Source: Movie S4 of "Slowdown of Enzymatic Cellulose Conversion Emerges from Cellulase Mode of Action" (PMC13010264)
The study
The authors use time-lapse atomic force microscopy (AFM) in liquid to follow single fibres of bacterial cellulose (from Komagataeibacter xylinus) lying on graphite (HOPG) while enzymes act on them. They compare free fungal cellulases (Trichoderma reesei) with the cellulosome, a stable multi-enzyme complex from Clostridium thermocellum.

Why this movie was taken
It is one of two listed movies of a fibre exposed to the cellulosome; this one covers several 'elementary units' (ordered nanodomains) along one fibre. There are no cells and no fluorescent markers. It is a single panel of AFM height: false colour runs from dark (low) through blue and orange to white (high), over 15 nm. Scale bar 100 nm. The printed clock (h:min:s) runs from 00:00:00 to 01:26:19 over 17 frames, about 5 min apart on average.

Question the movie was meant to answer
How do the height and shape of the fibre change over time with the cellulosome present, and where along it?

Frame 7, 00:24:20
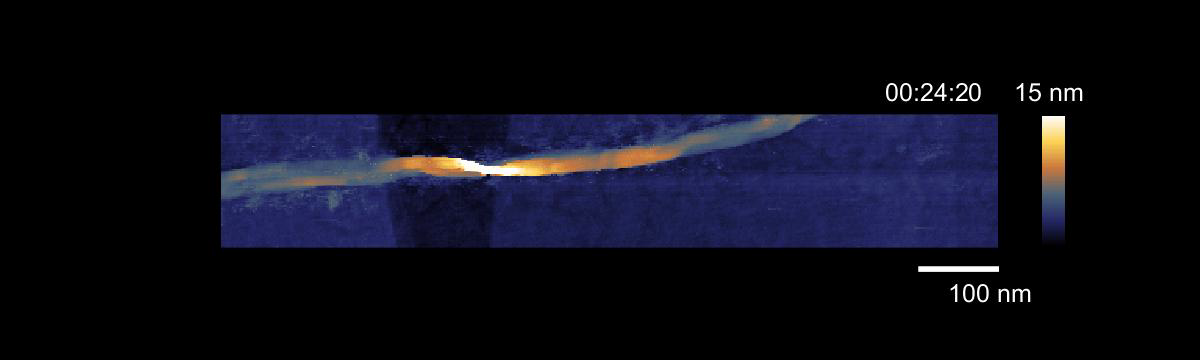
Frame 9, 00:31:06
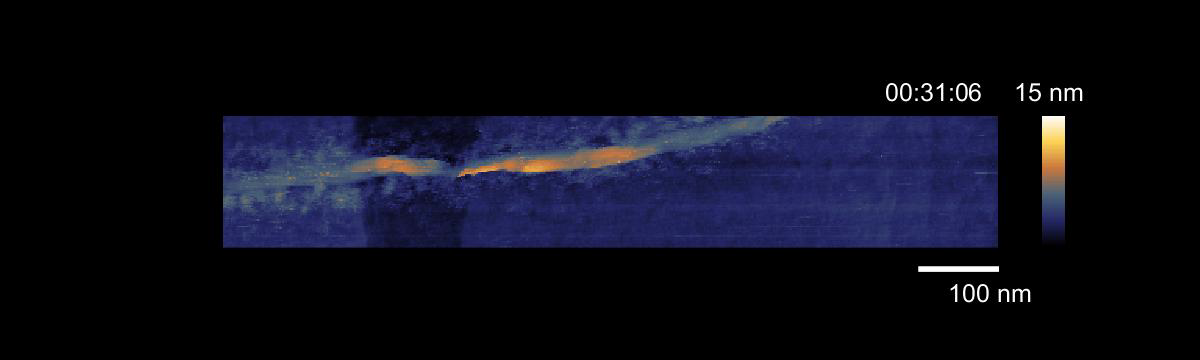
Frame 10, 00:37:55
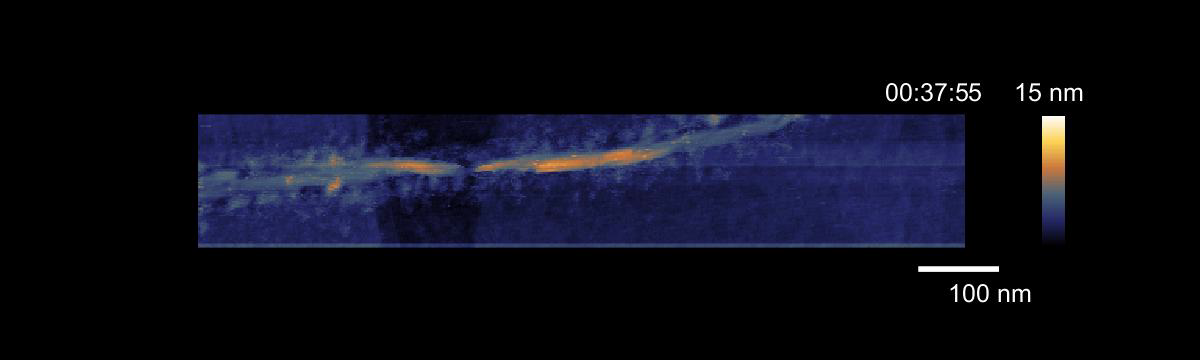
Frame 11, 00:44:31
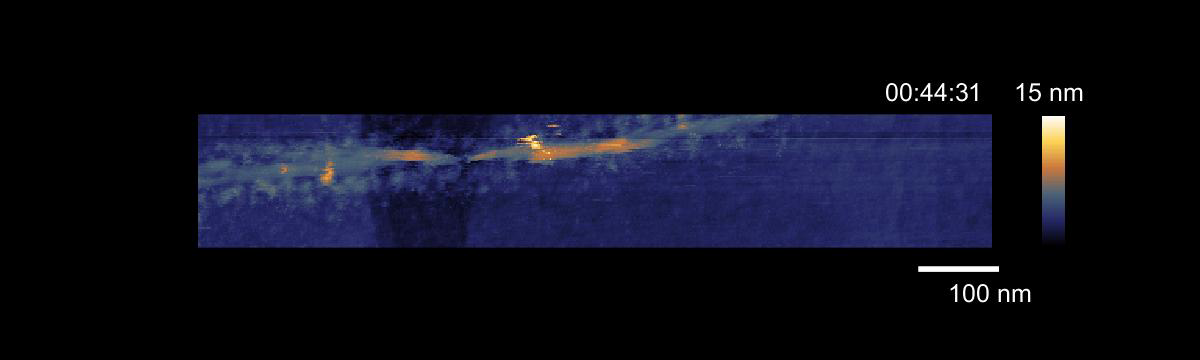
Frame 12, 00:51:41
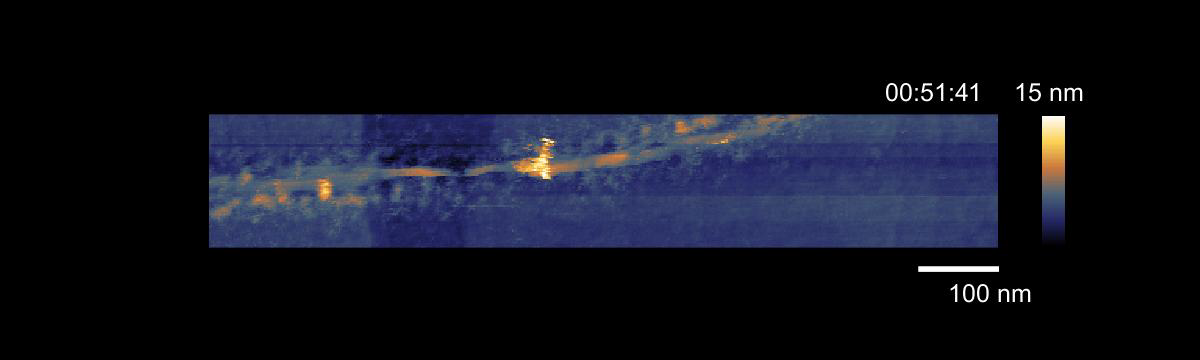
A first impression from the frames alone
A halo of material grows beside the fibre, turns granular, and remains along the path after the fibre has gone. Seen: ragged material appears first beside the flat units. It spreads into a band along the fibre and resolves into discrete lumps by frame 10. Graphite farther away stays almost bare; the distant close-ups show only faint, changing specks. Lumps remain beside the lost spanning unit to the end. Simple non-specific protein adsorption to graphite should cover the far support as well. Inference: the halo is therefore fed by the fibre or held near it. It could be flexible cellulosomes tethered at its edge, frayed microfibrils, or released insoluble chains that stick to graphite before digestion finishes. If the last is right, some lost fibre volume is displaced rather than converted to soluble sugar, which would change how height loss is read as hydrolysis.

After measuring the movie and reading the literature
Material gathers and stays beside a digested cellulose fibre
While a multi-enzyme complex digests one cellulose fibre, lumps about 2-3 nm high collect on the graphite within about 50 nm of it, mostly hold their places and remain where part of the fibre has gone; whether they are enzyme or cellulose scraps is untested.

A cellulosome is a large, flexible protein complex that carries many cellulases. Here it digests one cellulose fibre on graphite, and material builds up beside the fibre. What the material is was not tested: there is no inactive enzyme, bare-graphite control, label or wash.

The build-up itself is real. I converted colour to height and measured strips at rising distance from the fibre axis. At 22-30 nm on the open side, height climbs from about zero in the first six frames to 0.6 nm at 28 min and 1.5 nm at 86 min, and cover from none to half. At 60-90 nm, cover is 1% or less in 17 of 17 frames. The lumps are 2-3 nm high and mostly stay put: the pattern beats every shifted control in 10 of 10 frame pairs. They remain beside the vanished spanning unit.

The first reader was right that uniform adsorption does not fit; the fibre feeds the band or holds it. If scraps fell beside their source, the band should be heaviest where most fibre was lost. In seven segments there is no such link: the two with greatest loss gain little, while two flat segments lose little and gain much. In those two, most of the band precedes the clear loss. This leans towards recruited enzyme. Against it, five of seven segments show no such order, the segment with third-greatest loss gains most, the upper side has a different pattern, and over the whole fibre band and loss start together. I put enzyme at about 50%, fragments at 25% and a mixture at 20%.

Movie S5 shows the band too, but its clock matches in 14 of 14 frames compared, so it is probably the same run and independent repeats number zero. Three cellulase movies show at most a weak late fringe, but dose and temperature differ. Fig. S16, another cellulosome field, looks fuzzier late; I did not measure it.

The paper prints the band in Figs 4C, 4E and S17, with a softer-than-graphite signal. It names leftover 'enzymes or detached cellulose fragments' and excludes them; small islands and undefined material are masked out. I found no measurement of the growing band. Figs 5, S18 and S19 were read only as captions. The nearest earlier paper, PMC8576811, already reports cellulosome-made fragments that are degraded or leave the graphite.

So known ingredients are seen in a measured but unidentified band. That some fibre is displaced rather than dissolved remains possible, at about 20%. Inactive cellulosome, or a protease wash followed by fresh cellulase, would decide.

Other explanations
1. Cellulose fragments or displaced insoluble chains, about 25%. For: near-only; onset with loss over the whole fibre; the total over the broad strip falls less than the core; fragments are a known product of this enzyme. Against: no positive link with local loss in 7 segments (weak test); lumps look compact, not fibril-like (by eye). 
2. Enzyme and fragments in similar amounts, about 20%. Fits everything; the modulus maps show the band softer than graphite but cannot separate protein from wet cellulose. 
3. Tip contamination, feedback or drift artefact, about 3%. Against: both sides, around the S5 tip, fixed positions, absent farther away. A changed tip could still alter apparent size, and raggedness in frames 7-9 may include loose material moved by the tip. 
4. Uniform adsorption of protein to graphite, about 2%. Against: far cover 0.01 or less in 17 of 17 frames.

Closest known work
PMC13010264 (source, opened): prints the band, allows that residual structures may be enzyme or fragments, and reports nearly irreversible cellulosome binding. PMC8576811 (opened, passages of main text): nearest earlier work, same group, cellulosome on bacterial cellulose on graphite; fragments are 'fully degraded or removed from the graphite surface'; no growing side band in the passages read. PMC10877591 (opened, passages): single flexible cellulosomes sitting or moving on cellulose. What is left as new is only the measurement of the near-fibre band: its distance profile, persistence and weak relation to local loss. PMC5815216, PMC4828794, PMC9968341, PMC12811415: openings of abstracts only, not opened. Movies and supplements of the earlier papers were not viewed.

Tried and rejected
Uniform adsorption: rejected by near/far cover (17 of 17 frames). Scan noise: rejected by persistence (10 of 10 pairs). Debris proportional to local loss: not found, but not excluded (7 segments). S5 as an independent repeat: withdrawn because the clocks match. First per-segment core measure was biased where the frame missed the segment; replaced in a check. Automatic frame-4 panel edge was wrong; corrected. Modulus maps as an identity test: they do not discriminate.

